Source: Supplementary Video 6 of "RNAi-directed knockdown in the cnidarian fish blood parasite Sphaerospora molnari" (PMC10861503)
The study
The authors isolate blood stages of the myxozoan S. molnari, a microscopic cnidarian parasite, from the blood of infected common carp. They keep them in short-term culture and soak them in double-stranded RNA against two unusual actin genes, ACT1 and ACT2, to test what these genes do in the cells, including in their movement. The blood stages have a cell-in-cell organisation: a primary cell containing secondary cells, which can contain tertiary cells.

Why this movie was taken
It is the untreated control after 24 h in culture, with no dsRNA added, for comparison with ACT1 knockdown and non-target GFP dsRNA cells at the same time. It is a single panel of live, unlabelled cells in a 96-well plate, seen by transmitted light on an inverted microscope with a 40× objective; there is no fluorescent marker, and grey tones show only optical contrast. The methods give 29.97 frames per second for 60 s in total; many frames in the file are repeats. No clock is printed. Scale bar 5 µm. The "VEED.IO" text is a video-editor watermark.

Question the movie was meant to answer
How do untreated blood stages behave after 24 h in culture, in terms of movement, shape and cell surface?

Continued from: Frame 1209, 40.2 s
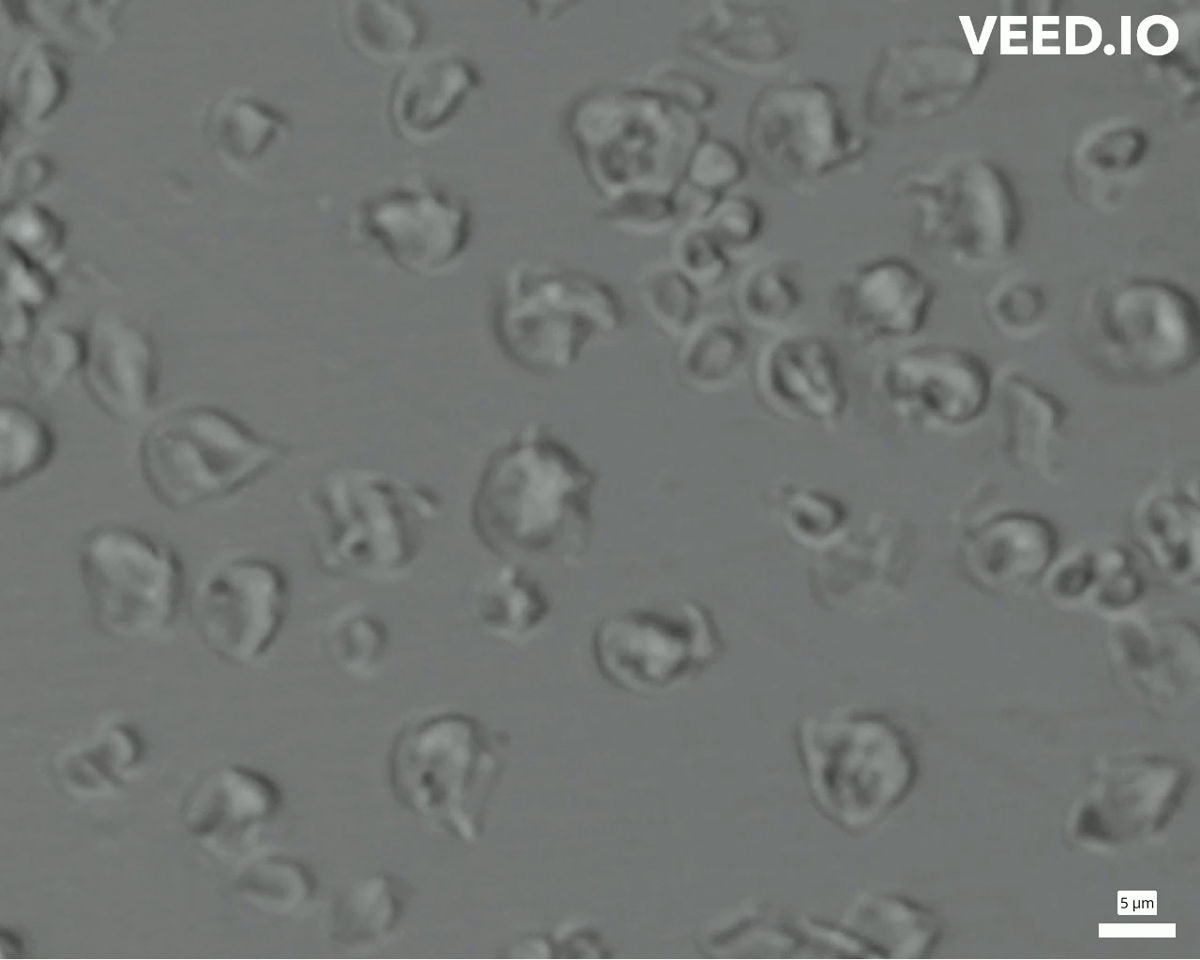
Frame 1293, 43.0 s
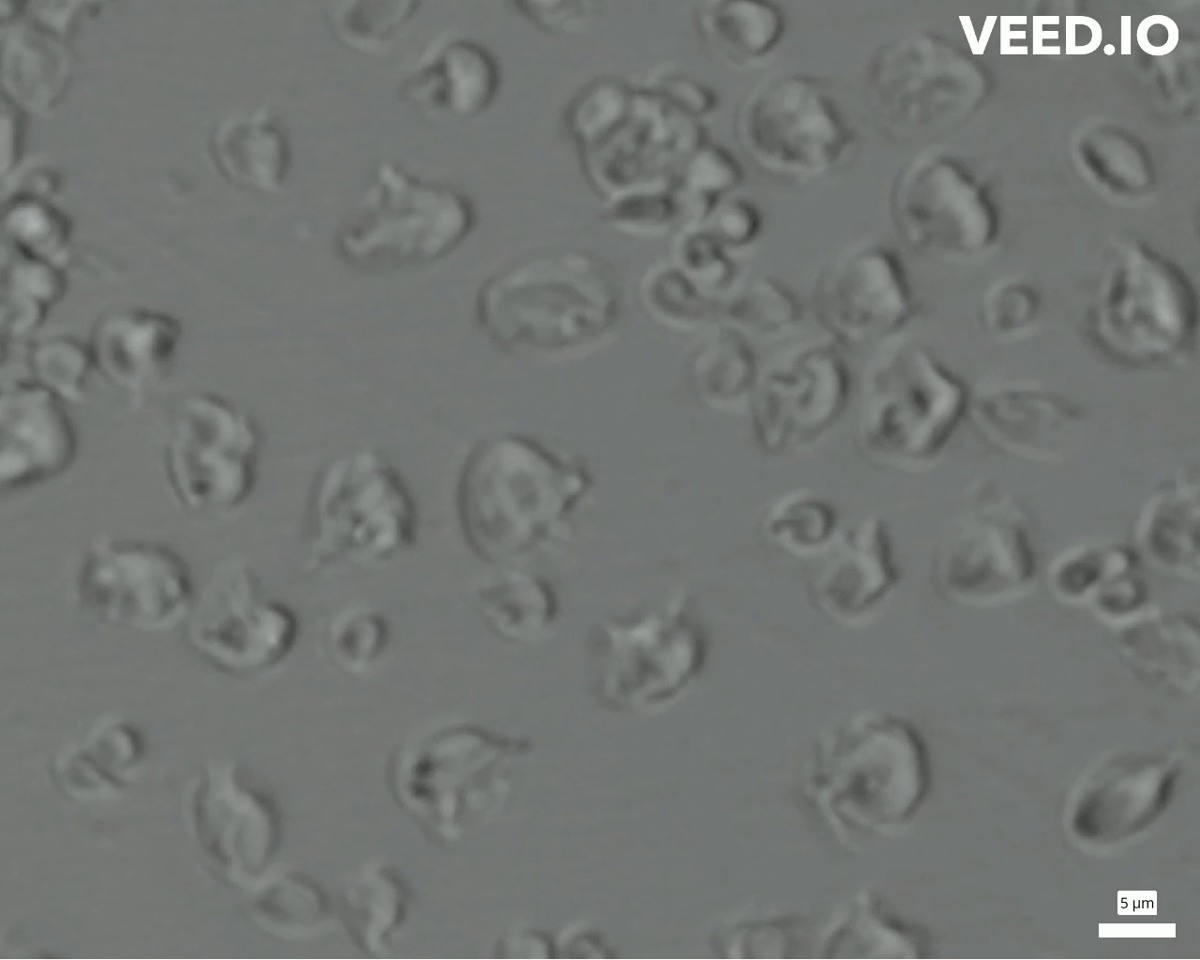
The parasites move their active surface around the cell at different rates, and some hold it in place. In the large cell near the field's edge, the ragged side is on the left flank at 40.6 s, carries spikes at the upper left by 42.0 s and becomes a projection at the top by 42.5–43.0 s. This roughly quarter-turn shift within 2.5 s fits turning or a travelling zone of cortical contraction. Its fringed neighbour instead takes its strands in and is nearly smooth by 42.0 s, ending with its formerly domed side straighter and rougher.

Polarity persists elsewhere. A central primary cell keeps a rounded back while its opposite flank passes from spikes to a flap and then a short knob. One small stage keeps a curled tail on the same side throughout, so a protrusion can also be held for seconds, perhaps by sustained cortical tension.

Below centre, another cell tapers to one point at 41.6 s and bears several spikes by 42.0 s, again too fast to need wholly new membrane. The cluster's core and paired bodies stay in place.

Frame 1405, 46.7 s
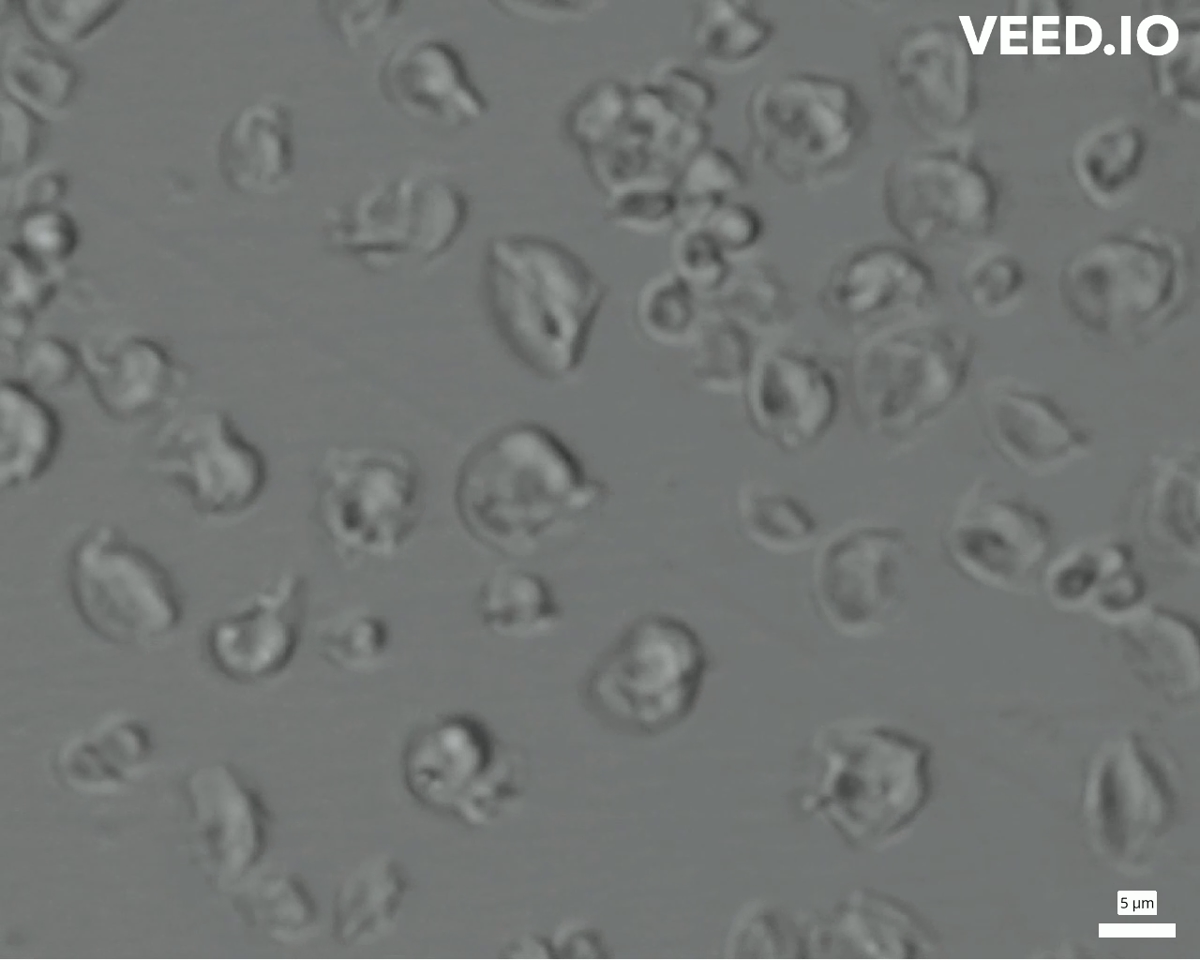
The parasites turn as whole bodies while they fold, and two cells now show this well. A lens-shaped cell near the lower edge swings its long axis steadily through roughly 50–60° by 45.6 s, keeping its outline as it goes, before spreading briefly into a broader, ragged sheet at 46.3 s. Another, beside the main cluster, is horizontal at 43.6 s, upright by 44.8 s and leaning the other way by 45.5 s, although it pleats on the way. Ordered rotation of a stable shape favours turning over a travelling contraction, at least in the first cell.

Other cells gather and release surface. Below centre, one narrows to a three-pointed form at 44.8 s, then is nearly smooth by 46.7 s, with rounded bodies inside that could be secondary cells or vacuoles. Its neighbour loses most of its fringe at 45.5 s but regrows a tuft on the same side, so polarity probably survives relaxation.

The small stage's curled tail is gone by 44.8 s, leaving a lens: that protrusion was held, but not permanent. The cluster core remains in place.

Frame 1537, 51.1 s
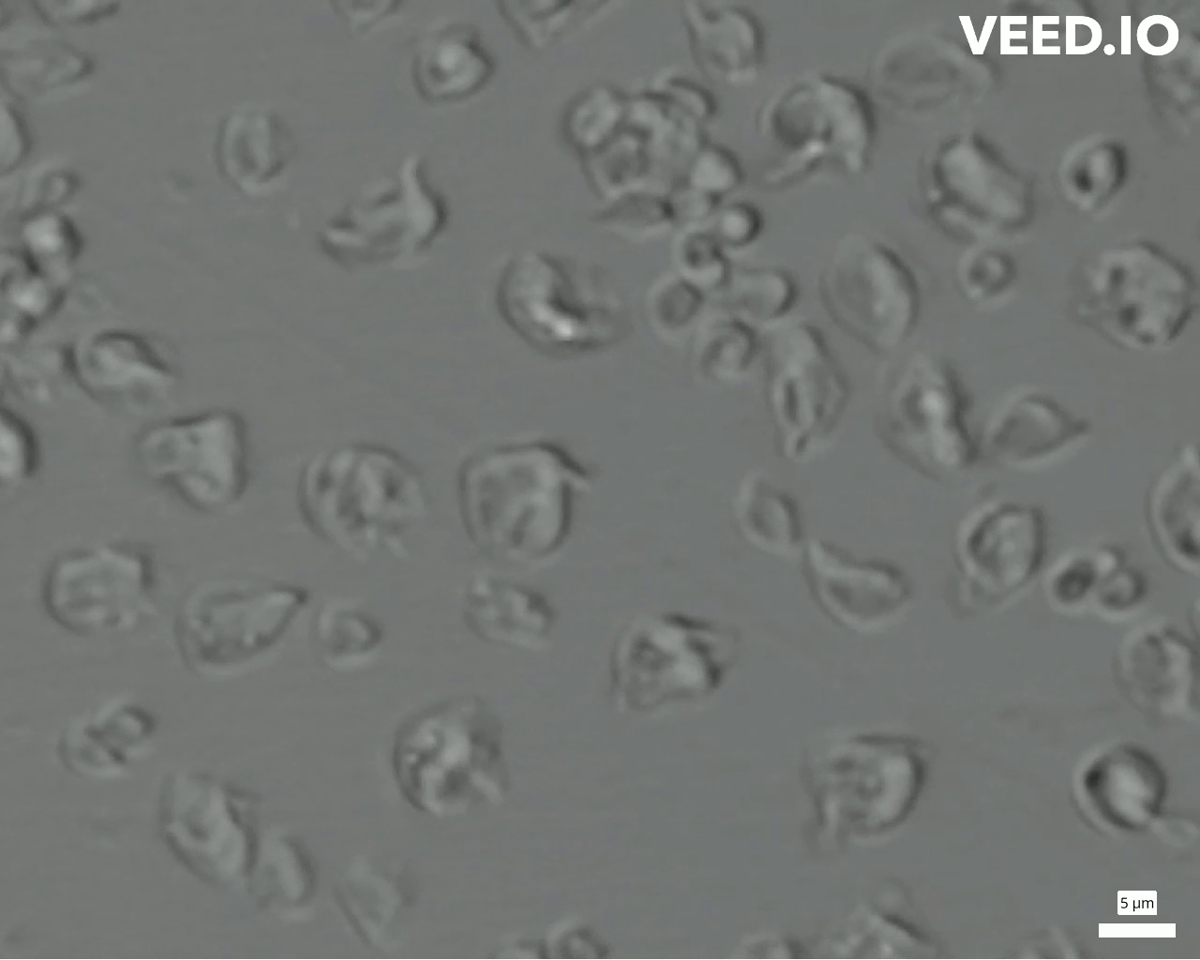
The parasites gather many small folds into one large one while keeping the active pole. Near the field's centre, a primary cell opens from a curved body at 46.7 s into a smooth oval by 47.1 s, then raises a crown of spikes over a rounded base by 48.9 s. It keeps one horn by 50.4 s and draws out into a teardrop by 51.1 s, its tip reaching a small lens-shaped stage, though adhesion cannot be judged. Below, a tuft becomes a curved tail by 48.2 s and then pleats, on the same flank. Cortical contraction probably drives both.

A broad, pale cell stays spread for about 2 s, compacts from roughly 7 to 5 µm by 49.6 s, re-spreads and is a spindle by 51.1 s, so spreading can be held but lost within a second. The large lens below the cluster swings its axis until 48.2 s and bends into a crescent by 49.6 s, combining turning with flexing.

Small bodies at the cluster's edge also grow points while its core stays put, so attachment does not abolish motility.

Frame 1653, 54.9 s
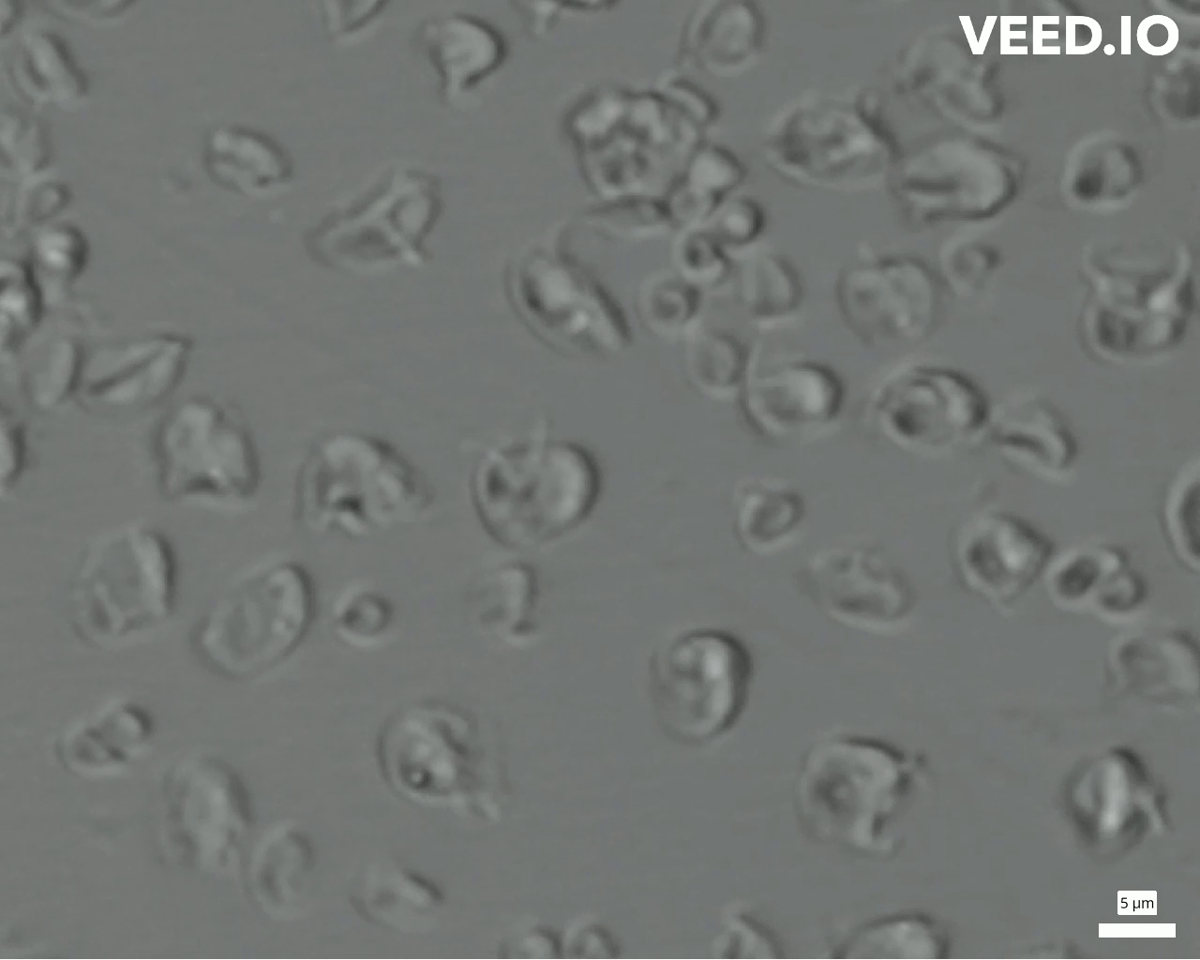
The parasites form spikes and tails as parts of broader membrane sheets. At the far side of the field, a large primary cell is mostly rounded until 53.6 s, raises thin projections by 54.3 s, and by 54.9 s is a cup with two horns and a faint sheet spanning them. The horns are probably thickened or folded sheet edges, pulled up by cortical contraction. Below centre, another keeps its convex back while its opposite flank holds a tail, then shows a pale sheet around it at 54.9 s.

Relaxation is as quick: a neighbour bears several spikes at 53.0 s, is mostly rounded by 53.6 s and a smooth oval by 54.9 s.

The teardrop's contact with the small lens-shaped stage ends by 51.7 s, so they did not bond lastingly. That stage then grows a point and rounds up by 54.3 s. Near the end of the minute, motility shows no obvious decline, while the cluster core and paired bodies stay put.

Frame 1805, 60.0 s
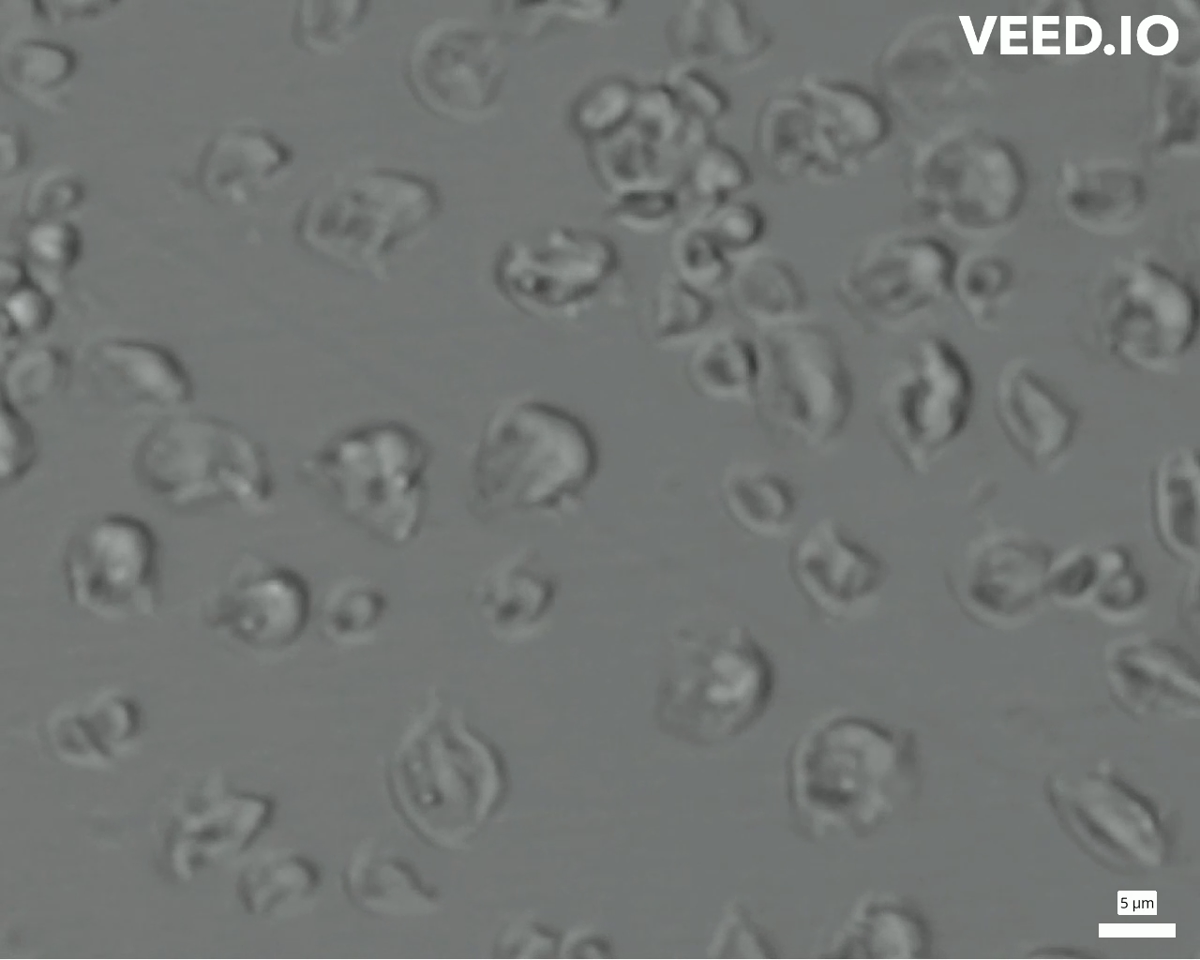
The untreated parasites finish the minute still reshaping vigorously, so a day in culture has not abolished motility. The two-horned primary cell closes its cup by 55.8 s, shows a broad ridged face at 56.6 s, then fans pleats to its left by 58.3 s and is compact with a lower-left fringe at 60.0 s. Its active side has therefore moved from the top, through turning or a travelling zone of contraction. The sheet-bearing cell below centre opens its tail into a triangular sheet by 58.3 s, then becomes a lens ribbed lengthwise, consistent with gathered membrane. Another gathers several projections into a single tail by 59.2 s.

Small round bodies join in: the small disc in the upper right, which also drew out earlier, carries a point from about 57.3 s that is longer by 59.5 s, and one beside the cluster is angular by 60.0 s, so inactivity can be temporary. The paired bodies and cluster core hold their arrangement.

For ACT1 knockdown, the baseline is reversible folding with shifting polarity, tumbling and little travel. Actin's role remains inferred here.

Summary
*S. molnari* blood stages move by continually folding and gathering their own surface, which reshapes and turns them but carries them little. Many primary cells at 0.0 s are polarised, with one smooth, domed side and spikes, flaps or tails on the other. Individual folds change within about half a second (10.4–11.3 s), while the active side can hold for seconds (15.0–16.8 s) or move around the cell (20.2–23.8 s, 40.6–43.0 s). Some cells turn as whole bodies, one lens swinging 50–60° between 43.0 and 45.6 s. Sheets gather into tails and reopen (37.9–40.2 s, 54.3–58.3 s), so the cells probably store surplus membrane and pleat it by contracting the cortex beneath; tilting explains some changes. Neighbours act out of step, the tracked cells show no common drift, and contacts between free cells often end within seconds, whereas the main cluster's core holds throughout. The rate of change is the same in every quarter of the minute. In earlier work an actin inhibitor and a myosin inhibitor each disrupted this tumbling (PMC5159882), so actomyosin is the likely driver, but nothing here tests it.

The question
The movie answers the question clearly in qualitative terms. After 24 h, untreated blood stages remain motile: most separate cells reshape continually, yet typically stray only about 2–3 µm, well under a cell width, while they can be followed. Their shape alternates between rounded, spread, lens-like and spiked forms, and their surface between smooth and pleated, with reversible sheets, spikes and tails. The sequences at 10.4–11.3, 11.6–13.3, 30.1–33.3 and 53.0–60.0 s show this best. It answers only partly on rates, because turning, tilting and folding overlap in a flat, unlabelled view, and true playback speed matters; the speed seen fits the 0.5–1 s fold lifetime reported from real-time recordings (PMC5159882). One field, without fresh or knockdown cells, cannot show whether culture slowed them or what ACT1 does. The authors' captions call the tumbling normal here and in the ACT1 and GFP dsRNA cells at 24 h, and report loss of axial motility, with folding retained, only in the ACT1 movie at 48 h.

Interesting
1. Tails and spikes may be gathered sheets, seen at 37.9–40.2 and 54.9–58.3 s. Cells could then reuse stored membrane instead of building each protrusion. I am fairly confident of the link in shape, less of the mechanism. Fast three-dimensional imaging with a membrane dye, with and without actin or myosin inhibitors, would test it.

2. The active side sometimes moves in order around the cell (20.2–23.8, 40.6–43.0 s). This could be a travelling contraction or whole-cell turning, and earlier work holds that the folds themselves turn the cell about its own axis (PMC5159882); confidence in the shift is moderate, in its cause low. Tracking surface beads and an internal inclusion together would separate them: both circle if the cell turns.

3. Some small, smooth bodies become active: one grows spikes between 31.7 and 33.3 s, and a disc that stayed nearly round for about half a minute is drawn out at about 32–38 s, rounds again, and has a point from 57.3 s. They may be parasite stages that pause, although residual host cells remain possible for those that stay inert, such as the paired bodies, which only drift about 6 µm and turn over the minute. Confidence is moderate. Longer tracking followed by parasite-specific labelling of the same cells would identify them.

